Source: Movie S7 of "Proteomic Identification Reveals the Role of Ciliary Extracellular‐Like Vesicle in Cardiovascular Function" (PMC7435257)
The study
The authors study a swelling on the primary cilium that they call the ciliary extracellular-like vesicle (cELV). They isolate these vesicles, list their proteins, and test what they do in cultured cells, zebrafish and mice.

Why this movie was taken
To follow cAMP in the cilium (cilioplasm) and cell body (cytoplasm) of a single living cell. A title card reads "Movie A: cELV signal in single ciliated cell", for isolated cELV added to the cell (5×10⁶ per µL). The supplement also assigns extracellular vesicles (EV) from other cells and forskolin (5 µM) to this movie; whether and where those parts appear in this file is unsure. Cells express 5HT6-mCherry-cADDis. Left: mCherry (red), the reference. Middle: 1/cADDis (green); cADDis is a downward sensor, dimming as cAMP rises. Right: mCherry/cADDis ratio, the cAMP level, with a colour bar from dark blue (low) to yellow (high). Images were taken at 48 per minute (about 1.25 s apart); a clock in seconds is printed. No scale bar is seen; the cell line is not stated.

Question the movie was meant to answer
Does cAMP change in the cilium or cell body after a treatment is added, and if so where and when?

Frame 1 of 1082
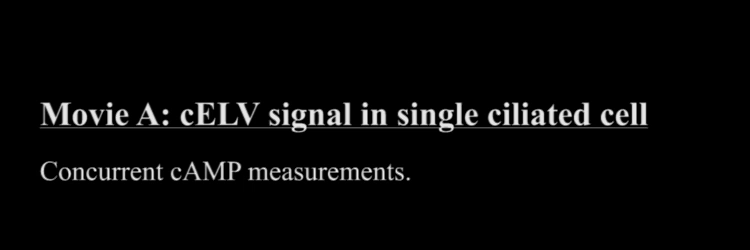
The system is a single living cell with a primary cilium, a solitary, microtubule-cored projection whose membrane is continuous with the cell surface. A transition zone at its base restricts protein traffic, and in other cells the cilium concentrates receptors, adenylyl cyclases and PKA. Cyclases make cAMP from ATP and phosphodiesterases break it down, so its level reflects the balance between them. Because cAMP is small enough to diffuse through the base, whether the cilium holds a level separate from the cytoplasm is a real question.

The cell expresses cADDis and mCherry fused to 5HT6, a serotonin receptor that traffics to cilia. cADDis dims as cAMP binds, while mCherry reports how much sensor is present, so a rising mCherry/cADDis ratio means rising cAMP. The 5HT6 receptor is itself Gs-coupled and might raise the resting level.

The experiment asks whether isolated cELV, vesicles from ciliary swellings, act as a signal on a receiving cell. If they engage surface receptors, cAMP could change within seconds to minutes; cargo delivered by uptake would probably act more slowly.

No cell is visible yet: the frame is only a title card naming cELV and concurrent cAMP measurement, so the resting state in cilium and cell body remains unknown.

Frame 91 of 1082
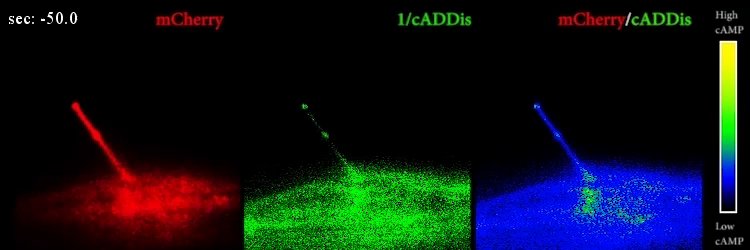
The cell is at rest, with low cAMP in the cilium and most of the cell body; the clock at -50 s presumably counts down to addition of cELV. Seen from the side, it holds a single straight cilium above its surface. mCherry fills the shaft, as expected for a sensor carried by 5HT6, and marks a small bulge midway and a swollen tip. These could be the swellings the study calls cELV, or local accumulations of membrane and transported cargo.

The mCherry/cADDis ratio is near the low end along the shaft, with only specks of higher signal at the bulge and tip. It reaches mid-scale in a patch just beneath the ciliary base, where mCherry is also concentrated. That could be a local cAMP pool near the centrosome, where PKA and cyclases cluster in other cells. It could equally be 5HT6 sensor in Golgi or endosomes, where incomplete maturation or acidity dims cADDis without cAMP. Later changes must be judged against this uneven baseline.

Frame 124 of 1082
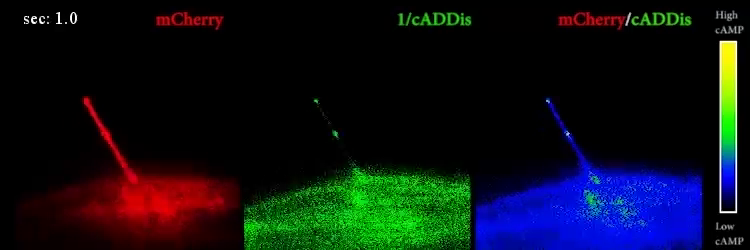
The cell holds its resting cAMP level up to time zero, and one second past it shows no response beyond baseline flicker. The mCherry/cADDis ratio stays near the low end along the shaft and through most of the cell body. The patch beneath the base weakens and then partly recovers, while the specks at bulge and tip come and go, including a brighter one at the bulge now. With so little sensor there, noise or focus could explain them.

The cilium swings as a straight rod about its base, leaning over and then standing more upright around time zero. Addition of fluid could have pushed it, though cilia also sway with cortical forces. If flow did, mechanical stimulation could accompany any vesicle effect.

The bulge keeps its place about two-fifths of the way down from the tip. Intraflagellar transport would typically carry cargo several micrometres in this time, so a stable membrane swelling now seems likelier than moving cargo.

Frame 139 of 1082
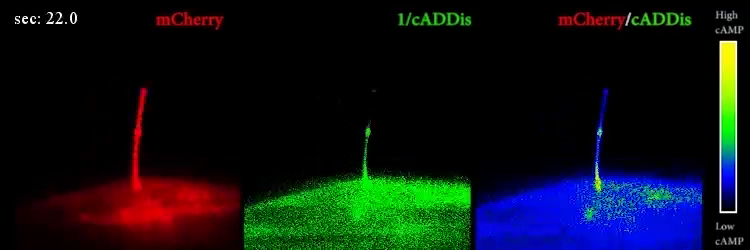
The cilium appears to respond, with cAMP rising first near its base. The mCherry/cADDis ratio there stays at about a quarter of the scale through 16 s, climbs by 19 s and reaches the upper scale at 22 s. The 1/cADDis signal then runs from base to bulge, while the shaft beyond stays low. cAMP diffuses fast enough to cross a cilium in under a second (PMC10226274), so a lasting gradient would suggest local synthesis near the base, with buffering or phosphodiesterases limiting its spread. A Gs-coupled receptor engaged by cELV could drive this, but that is a guess.

The cytoplasm on one side of the base is not silent: its 1/cADDis rises by about 60% between 16 and 22 s while mCherry barely changes, although its ratio rises little and the opposite side stays flat. Some cAMP may therefore rise in the nearby cell body too.

The cilium swings upright and bows as this happens, the cell edge shifts, and mCherry at the base jumps by about a quarter between 19 and 22 s. A new focal plane could contribute to both rises. Bending itself is a less likely cause, since flow lowered ciliary cAMP in renal cells carrying this sensor (PMC6484033).

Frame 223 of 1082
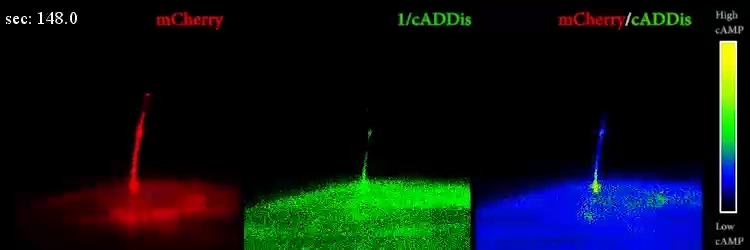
The raised signal at the ciliary base is sustained: the mCherry/cADDis ratio there stays in the upper part of the scale from 22 to 148 s, sagging slightly toward the end. It persists while the cilium leans each way, bends sharply at 127 s and partly straightens, so a passing motion artefact is unlikely to explain it. A lasting change of focal plane when it began remains possible.

The rise spreads little. The lower shaft brightens up to and beyond the bulge only in a flash at 85 s, normal three seconds before and after, while its ratio otherwise stays well below the base and the distal shaft stays low. Because free cAMP should even out along a cilium within seconds, a gradient lasting two minutes would need continued synthesis near the base, balanced by phosphodiesterases or binding to PKA. Uneven sensor behaviour remains possible.

Most of the cell body stays low in ratio, but the cytoplasm on one side of the base keeps the higher 1/cADDis it gained with the ciliary rise, so a local cytoplasmic response is not excluded. The distal cilium is intermittently hard to judge, because its mCherry fades and returns as it sways; its doubled image in the ratio at 127 s shows movement between the two exposures.

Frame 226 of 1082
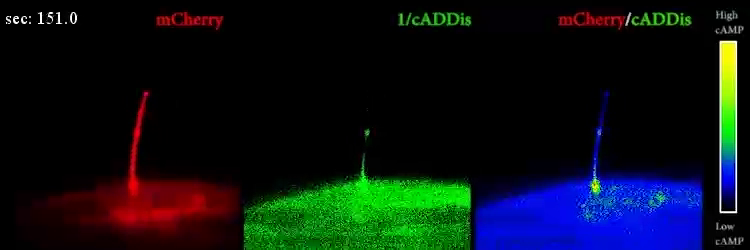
The cilium keeps its basal cAMP signal high while the rest of the shaft stays low, and its far end can now be judged again. mCherry returns along the whole distal shaft within three seconds. That is too fast for sensor delivery or regrowth, so the earlier fading was probably the cilium swaying out of focus, not loss of its tip. With the distal membrane back in view, its mCherry/cADDis ratio is still near the low end, which fits a gradient within the cilium, although a thin, dim shaft gives a weak reading.

The cell body now shows more mid-scale specks just beneath the base and beside it, in the same sensor-rich zone as before. This might be cAMP beginning to leak from the base or to rise around the centrosome. Over three seconds, though, it is no larger than the patch's earlier flicker, and the deeper cytoplasm remains low, so this adds no firm evidence of a cytoplasmic response.

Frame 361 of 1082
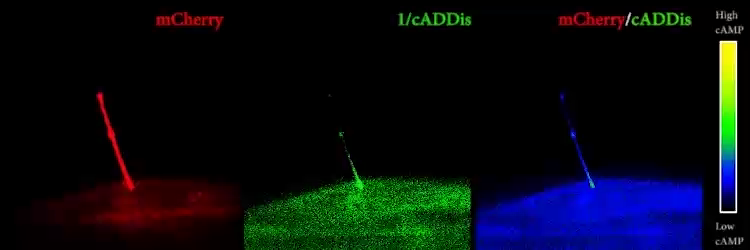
The ciliary base loses most of its raised cAMP signal, but the main fall is not a clean biological decline. Its mCherry/cADDis ratio drops from the upper scale to just below mid-scale within three seconds, between 151 and 154 s. In the same step 1/cADDis falls by about 40% across the cell body, mCherry there rises by about a quarter, and every higher-ratio speck in the cytoplasm disappears, while both signals at the base barely change. Such a uniform switch points to an exposure, display or focus change, so it cannot be read as phosphodiesterases clearing cAMP.

After the step, the base holds level to about 220 s and then sinks slowly to around a quarter of the scale, where it stood before the rise. The narrow zone in the lowest shaft still exceeds the cell body, and the distal cilium stays low. A slow return toward rest, through falling cyclase output or receptor desensitization, would fit this tail.

mCherry fades by about half in the cell body over the same period, so bleaching or defocus could lower the cytoplasmic ratio and hide a small rise. The cilium straightens and leans steadily to one side without the basal signal recovering, so bending alone does not sustain it.

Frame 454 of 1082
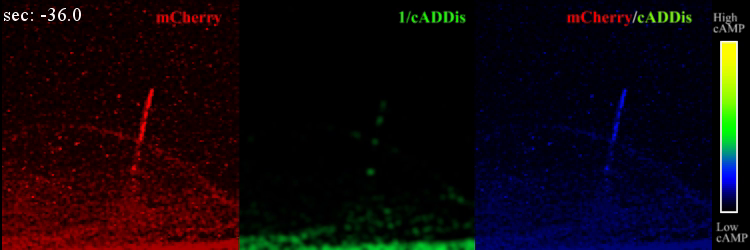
The cELV recording ends with a small raised signal still at the ciliary base, and a second recording, titled as the EV test, opens on what appears to be a different cell. The differences between the two frames are therefore not a response. EV from other cells test whether vesicles in general, or simply the addition of fluid, can raise ciliary cAMP, or whether cELV carry something particular.

At -36 s the cell is at rest before EV. mCherry marks a straight shaft without a clear bulge. The shaft dims below a faint arc crossing it, probably a cell margin, so the lower cilium may sit in a membrane pocket or behind that edge.

The displayed mCherry/cADDis ratio is low in cilium and cell body, but here it follows mCherry almost exactly and hardly depends on 1/cADDis, unlike in the cELV cell. It may therefore report where the sensor is rather than how much cAMP is present. The 1/cADDis signal itself is weak and only dotted along the shaft. A small rise could be missed, so a lack of response would be weaker evidence than the cELV rise.

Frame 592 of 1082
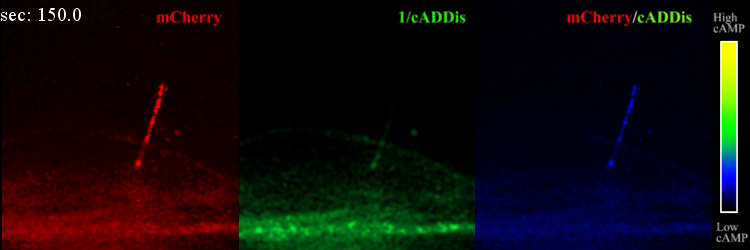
The cell gives no clear cAMP response to EV in its cilium or cell body through 150 s, but this recording could hardly show one. The displayed mCherry/cADDis ratio stays near the low end from base to tip, yet it tracks mCherry alone, so its flatness says little about cAMP. Whether these EV lack whatever raised the basal signal in the cELV cell, and whether fluid addition alone can raise it, therefore stays open. This is also a different cell, whose competence to make cAMP is untested.

The 1/cADDis signal, the one reading here that should follow cAMP, strengthens across the cell body at about 70 s, and the ciliary base brightens in it too by about 81-113 s. Much of the grain outside the cell vanishes as the cell body brightens and mCherry there rises slightly, pointing to an imaging change rather than cAMP synthesis. A real rise hidden within that change cannot be excluded.

The distal cilium fades and reappears, probably swaying through focus. The lower shaft is now continuous below the arc, so its earlier dimming probably reflected focus too, though a membrane pocket remains possible.

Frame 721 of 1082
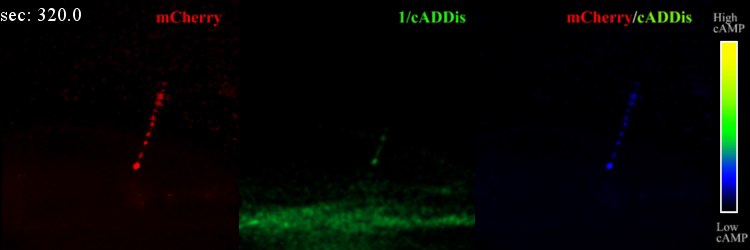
The cell still shows no clear cAMP response 320 s after EV, though the test remains weak. 1/cADDis, the more informative signal here, stays about level in the cell body until it weakens near the end, and fluctuates at the ciliary base without a sustained rise, so a large delayed response looks unlikely. The mCherry/cADDis ratio adds little, because it continues to follow mCherry: as mCherry in the cell body falls by about three-quarters, with a sharp final loss by 304 s, the ratio there falls to nothing while 1/cADDis persists. Bleaching, defocus or a display change could cause this, and none would report cAMP.

Sensor does appear to gather below the ciliary base: an mCherry spot emerges by about 200 s, becomes compact by 251-261 s and is lost abruptly at about 300 s. It may be Golgi or endosomes near the centrosome carrying 5HT6 sensor, either collecting or passing through focus; its low ratio cannot exclude a local cAMP pool.

mCherry along the shaft becomes more beaded by 291-320 s. Receptor clusters or transport trains could explain this, but so could a weakening signal, as grain returns outside the cell from 299 s.

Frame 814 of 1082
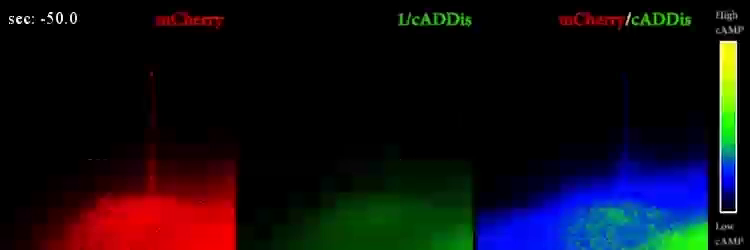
The EV recording ends without a visible response, and a third, apparently different cell is now at rest, 50 s before forskolin. Forskolin crosses membranes and activates most transmembrane adenylyl cyclases directly, bypassing receptors. It therefore tests whether cells like these can raise cAMP, and whether the sensor reports it in both compartments, though it cannot show that the EV cell itself was competent.

This cell starts differently. mCherry is far stronger in the cell body than in its thin, upright cilium, so more 5HT6 sensor probably remains outside the cilium. The mCherry/cADDis ratio is low along the shaft but mid-scale beneath the base, and higher in the deeper cytoplasm at one side. That could be higher resting cAMP, perhaps helped by Gs-coupled 5HT6, or immature or acid-dimmed sensor in internal membranes. Blocky compression blurs the cell surface here, so this pattern needs confirming, and any rise must be judged against this cell's own baseline.

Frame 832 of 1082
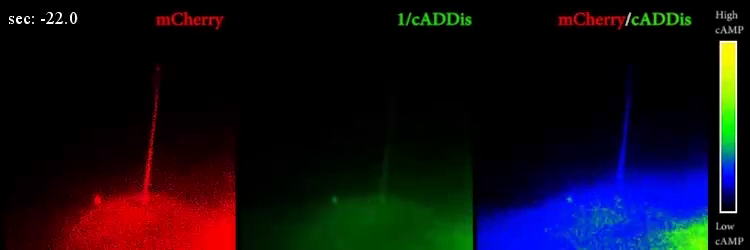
The cell is still at rest 22 s before forskolin, with no sustained cAMP change in cilium or cell body. Its cilium fades until only a faint tip and base remain, then mCherry fills the whole shaft within three seconds. That is too fast for regrowth or sensor delivery, so the cilium was probably out of focus. In view, the shaft carries more sensor than I inferred from its earlier dimness, and its mCherry/cADDis ratio is low from base to tip.

The earlier higher-ratio zones survive now that the image is sharper. The compact, sensor-rich patch beneath the base weakens, then gives way to a more diffuse one, while the deeper cytoplasm at one side stays higher. As the shaft returns, a small mid-scale mCherry spot also appears at the cell surface beside the base, possibly a vesicle or membrane cluster. These simultaneous changes suggest a shifted focal plane rather than cAMP synthesis, so a forskolin response must exceed them and last.

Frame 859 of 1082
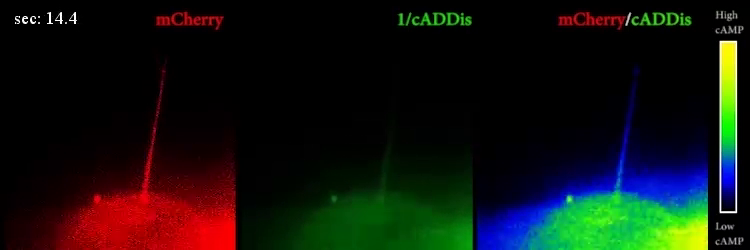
The cell body responds to forskolin with a broad cAMP rise, starting between 6.0 and 8.8 s after time zero. Its mCherry/cADDis ratio goes from about a fifth of the scale to more than a third across the nearer cytoplasm by 8.8 s. By 14.4 s it approaches mid-scale there and three-quarters on the side that began higher. mCherry stays flat while 1/cADDis brightens, by about 7% at first and 15-17% by 14.4 s, so the rise comes from the sensor's cAMP signal, not from added sensor. Direct activation of many cyclases at once would fit this speed and spread. The ratio gains far more than the 1/cADDis image does, however, so its size should not be read literally.

The cilium follows from its base: the ratio rises at the junction by 8.8 s and along the lowest shaft by 14.4 s, while the distal shaft stays low. Cytoplasmic cAMP may be entering through the base, although ciliary cyclases or glare from the cell body could contribute. The cELV cell raised its base without such a broad cytoplasmic rise.

The surface spot rises too, so it may share cytosol with the cell.

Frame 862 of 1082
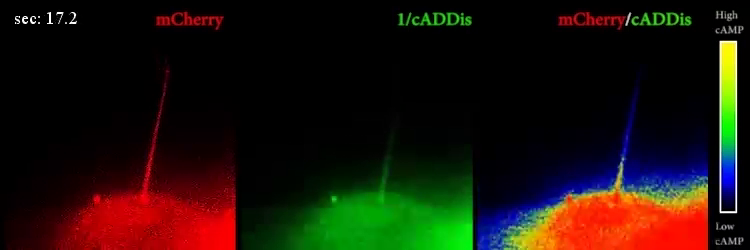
The forskolin response appears to surge between 14.4 and 17.2 s: the cell body's mCherry/cADDis ratio jumps past the top of the printed scale and the ciliary base goes with it. The ratio reaches the upper scale along roughly the lowest third of the shaft but stays low beyond, so the cytoplasm still leads the cilium. This would fit cAMP entering from the cell body, with ciliary cyclases possibly contributing. Weak distal sensor or cytoplasmic glare near the base could exaggerate the gradient.

mCherry stays steady while 1/cADDis roughly doubles in the cytoplasm and lower shaft and rises by two-thirds in the haze outside the cell, all within 2.8 s. Places with similar mCherry and 1/cADDis brightness also read more than twice as high a ratio after the jump as before it. A change of exposure or display therefore probably accounts for much of the surge. The smaller cytoplasmic rise already under way is the safer evidence that forskolin raised cAMP.

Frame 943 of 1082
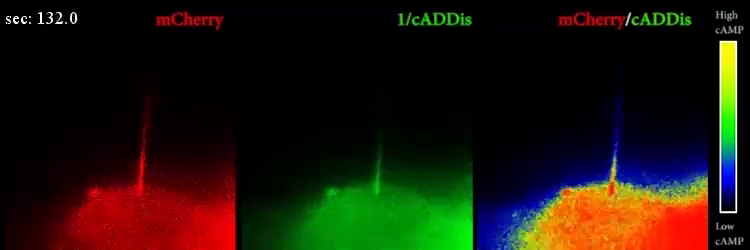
The cell holds its forskolin-raised cAMP signal for nearly two minutes, and the lower cilium catches up after the cell body has levelled off. Between 20 and 37 s, 1/cADDis along the lower shaft rises by about 40% above its surroundings while mCherry there gains under 10%, and the cytoplasm stays flat. It then holds, with a smaller gain by 121 s as the cilium turns upright. A lag of this kind could come from ciliary cyclases adding cAMP slowly, or from delayed entry through the base, though a shift of the shaft into focus may help.

The cytoplasmic mCherry/cADDis ratio stays above the printed scale, then drops once, between 104 and 107 s, and stays there except on the side that began higher. mCherry falls by about a tenth in the same step, so a focus change explains it better than phosphodiesterases. The ciliary base merely keeps its level, and therefore stands out above the nearby cytoplasm from 107 s; this is not evidence of extra synthesis in the cilium.

The distal shaft remains low, although free cAMP should reach it within seconds. It also blurs as the cilium turns upright. Since haze outside the cell gives a graded ratio too, displayed values partly follow brightness, so the ciliary gradients, including the cELV one, deserve less trust.

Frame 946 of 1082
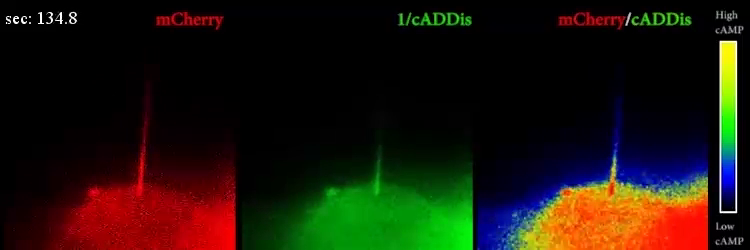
The cell did not visibly change its cAMP over these three seconds. Cytoplasm and ciliary base both stay high, and the base remains slightly above the cytoplasm beside it. The easing noted earlier does not continue here, though three seconds is too short to distinguish a plateau from a slow decline. A steady level would mean that cyclases, presumably still driven by forskolin, are making cAMP about as fast as phosphodiesterases remove it.

The distal cilium also stays low in the mCherry/cADDis ratio, even as mCherry shows its upper shaft a little more clearly, probably through a small sway into focus. The slight gain in mCherry leaves the ratio pattern unchanged, so a brief loss of focus is not the whole reason the tip reads low. The thin distal shaft still gives little 1/cADDis signal, however, so weak detection there remains as plausible as a real cAMP gradient.

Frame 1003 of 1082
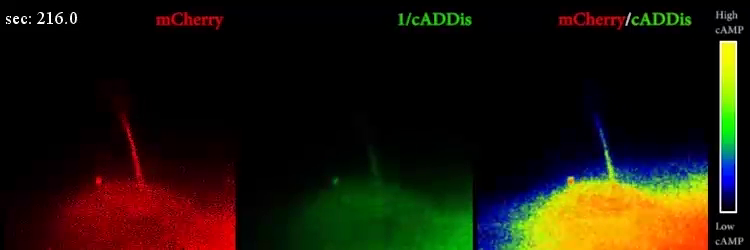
The cell still reads high at 216 s, though how much of its forskolin-raised cAMP persists is uncertain. Between 134.8 and 137.6 s the cytoplasmic mCherry/cADDis ratio falls from far above the printed scale to closer to its top, then drifts only slightly lower. In that one step 1/cADDis falls by more than half in the cell, and by far more in the cilium and haze, and the cilium jumps from upright to leaning. This reverses the step at 14-17 s, so both probably include an exposure, display or focal-plane change.

In the nearer cytoplasm, 1/cADDis is now no brighter than it was before forskolin, although the ratio reads several times higher there. On the side that began higher, it remains above its starting level. The high ratio therefore cannot by itself show that cyclases are still outpacing phosphodiesterases.

The ciliary base falls too and no longer clearly exceeds the nearby cytoplasm. The lower shaft's ratio sinks at 138 s and again at 194 s as its mCherry and 1/cADDis both weaken, then recovers each time, which fits focus better than rapid cAMP cycling. The distal shaft stays low, and the cilium's new lean brings no lasting cAMP rise.

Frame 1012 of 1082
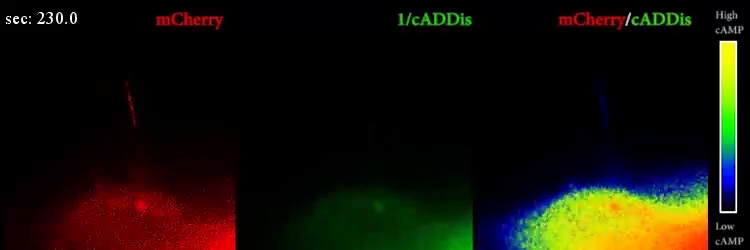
The cell probably keeps its forskolin-raised cAMP, while a change of focal plane accounts for most of what differs here. The mCherry/cADDis ratio across the nearer cytoplasm slips from above the printed scale to around its upper end between 218.8 and 224.4 s. In the same seconds the lower shaft and the surface spot vanish, so this step is weak evidence that phosphodiesterases are gaining on the cyclases. The side that began higher stays highest.

The new plane brings a compact, sensor-rich spot into view beneath the ciliary base. It lasts from 221.6 s onward with a ratio above its surroundings, and resembles the patch seen before forskolin. It is probably Golgi or endosomes near the centrosome carrying 5HT6 sensor; a local cAMP pool is possible, but displayed ratio partly follows brightness.

The upper cilium comes into sharp mCherry focus at 221.6 and 230 s, yet its ratio stays low with almost no 1/cADDis signal. Defocus alone therefore cannot explain the low distal reading, though weak detection still could.

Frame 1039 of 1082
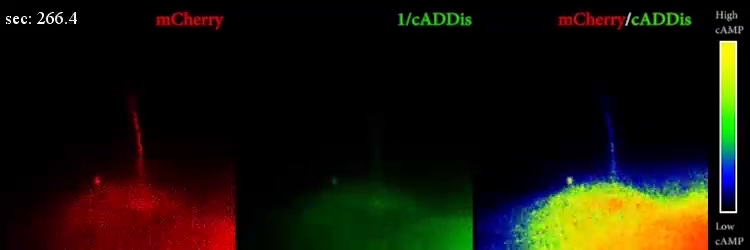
The cell's displayed cAMP level stays high at 266 s. The cytoplasmic mCherry/cADDis ratio remains around or just above the top of the printed scale, highest on the side that began higher. This could mean that cyclase output roughly matches phosphodiesterase breakdown. However, 1/cADDis in the nearer cytoplasm is still below its level before forskolin, so a partial return toward rest cannot be excluded.

The lower cilium and the surface spot come back gradually. mCherry reappears along the lower shaft by 236-241 s and 1/cADDis follows faintly, while the sensor-rich patch beneath the base fluctuates and becomes more diffuse. The cell is probably drifting back through focus, so the surface spot's climb to the top of the scale by 261 s, as its mCherry brightens too, need not be new cAMP.

From 252 s, higher-ratio specks appear in the lower shaft and reach about midway by 261-266 s, while the far end stays low. cAMP might be extending outward from the base, but better sensor detection explains the specks equally well.

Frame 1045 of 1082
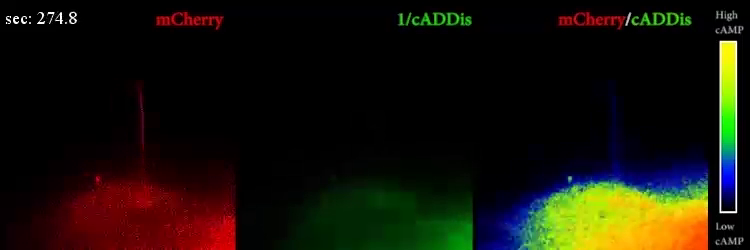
The cell keeps its forskolin-raised cAMP, and the brief surge within this interval is probably not a real pulse. The mCherry/cADDis ratio is steady through 269 s. At 272 s it rises across the cytoplasm and up the lower shaft, then by 275 s falls slightly below where it began. 1/cADDis brightens and dims in cell, cilium and surrounding haze together, while mCherry in the cell body barely follows. Making and clearing cAMP, and freeing it from the sensor, would be unlikely to act so uniformly within about three seconds each way, so a focus or exposure change fits better.

The cilium swings from leaning to upright by 275 s. Its upper shaft shows sharply in mCherry while the lower shaft and surface spot weaken, again suggesting a new focal plane. The lower shaft's higher-ratio specks vanish too, so the outward cAMP spread I considered earlier now has less support. The distal shaft stays low, with almost no 1/cADDis signal to judge it by.

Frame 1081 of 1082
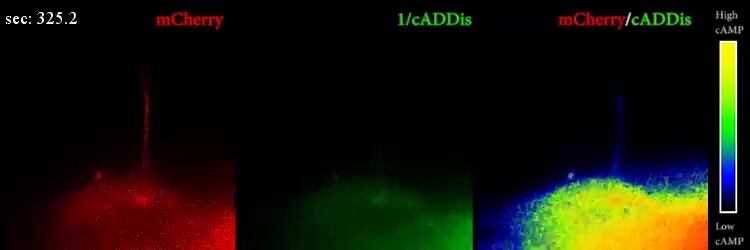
The cell still reads high in cAMP at 325 s, essentially as the recording ends. The cytoplasmic mCherry/cADDis ratio barely moves over these 50 s, and 1/cADDis and mCherry are nearly flat too, so cAMP is probably steady now. Its level is less certain: the ratio in the nearer cytoplasm is about four times its resting value, although mCherry has halved there and 1/cADDis lies below where it started. The displayed ratio no longer matches those two signals on their original scale.

The sensor-rich patch beneath the ciliary base becomes compact by 283 s and persists in mCherry and 1/cADDis, with a ratio slightly above its surroundings. Its lasting position favours a real structure, probably Golgi or endosomes near the centrosome, over passing cargo. The surface spot only flickers.

The cilium stays upright and low in ratio. mCherry marks the lower shaft again by 300-325 s, yet its early basal rise does not return. Ciliary cAMP may have fallen below the cytoplasm's, but faint 1/cADDis leaves weak detection possible.

Across three apparently different single cells, cELV preceded a raised signal at the ciliary base, the EV recording could not settle whether cAMP changed, and forskolin raised the cell body first and then the lower cilium.

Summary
The primary cilium and cell body share one cell but may hold different cAMP levels, each set by cyclases making cAMP, phosphodiesterases clearing it, and diffusion through the ciliary base. Three recordings, titled cELV, EV and forskolin, test this in apparently different single cells.

In the cELV cell, the mCherry/cADDis ratio at the ciliary base stayed near baseline through 16 s, rose at 19-22 s and stayed in the upper scale to 151 s, while the distal cilium stayed low. The cytoplasm on one side of the base gained 1/cADDis with it. The base then fell in one step by 154 s, together with an image-wide change, and declined slowly from about 220 s.

The EV cell showed no clear response through 320 s, but its ratio image followed mCherry alone.

The forskolin cell raised cAMP across its cell body between 6.0 and 8.8 s, with the ciliary base following. The jump past the printed scale at 17.2 s and the drop at 137.6 s were probably largely exposure or display steps. Between them the lower cilium rose further, at 20-37 s. The cytoplasmic ratio was still high at 325 s.

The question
Partly answered. After cELV, cAMP apparently rose at the ciliary base by 19-22 s, perhaps with a local rise beside it in the cell body (frames 124-226); its end cannot be timed (frame 361). After EV, neither compartment clearly changed, but a response could have been missed (frames 454-721). After forskolin, the cell body rose within nine seconds and the lower cilium followed (frames 814-943). The first 15 s after forskolin are the firmest result, with 1/cADDis up 15-17% and mCherry flat. The same sensor reported forskolin rises in both compartments of renal cells (PMC6484033).

The limits are one cell per treatment, no vehicle control, and no forskolin on the EV cell. The onset and end of the cELV rise both coincide with changes of focus or display, and the ratio scale does not stay comparable across the steps. Distal cilium, small cytoplasmic changes and late forskolin levels are therefore unreliable.

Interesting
First, the ciliary cAMP signal stayed basal for about two minutes after cELV, though cAMP diffuses fast enough to cross a cilium in under a second (PMC10226274). Cyclases near the base, with phosphodiesterases or PKA binding, could confine it. Confidence is low, because distal sensor signal is weak and a lasting focus change may have helped. Photoreleasing cAMP at the tip, inhibiting phosphodiesterases and imaging a cAMP-insensitive sensor mutant would test this.

Second, the cELV cell's mid-shaft bulge kept its place and still carried 1/cADDis and higher-ratio specks at 151 s (frame 226). It may be a membrane swelling with its own signalling content, or simply hold more sensor. Confidence is moderate for a stable structure and low for a cAMP pool. Correlative electron microscopy and imaging labelled IFT proteins with the mutant sensor could separate these.

Third, the lower cilium kept gaining 1/cADDis for about 17 s after the forskolin-treated cytoplasm had levelled off (frames 862-943). Slow ciliary cyclases could explain this, since diffusion should equalise the two faster; a shaft moving into focus could too. Confidence is low to moderate. Volume imaging at constant exposure, with and without knockdown of ciliary cyclases, would test it.

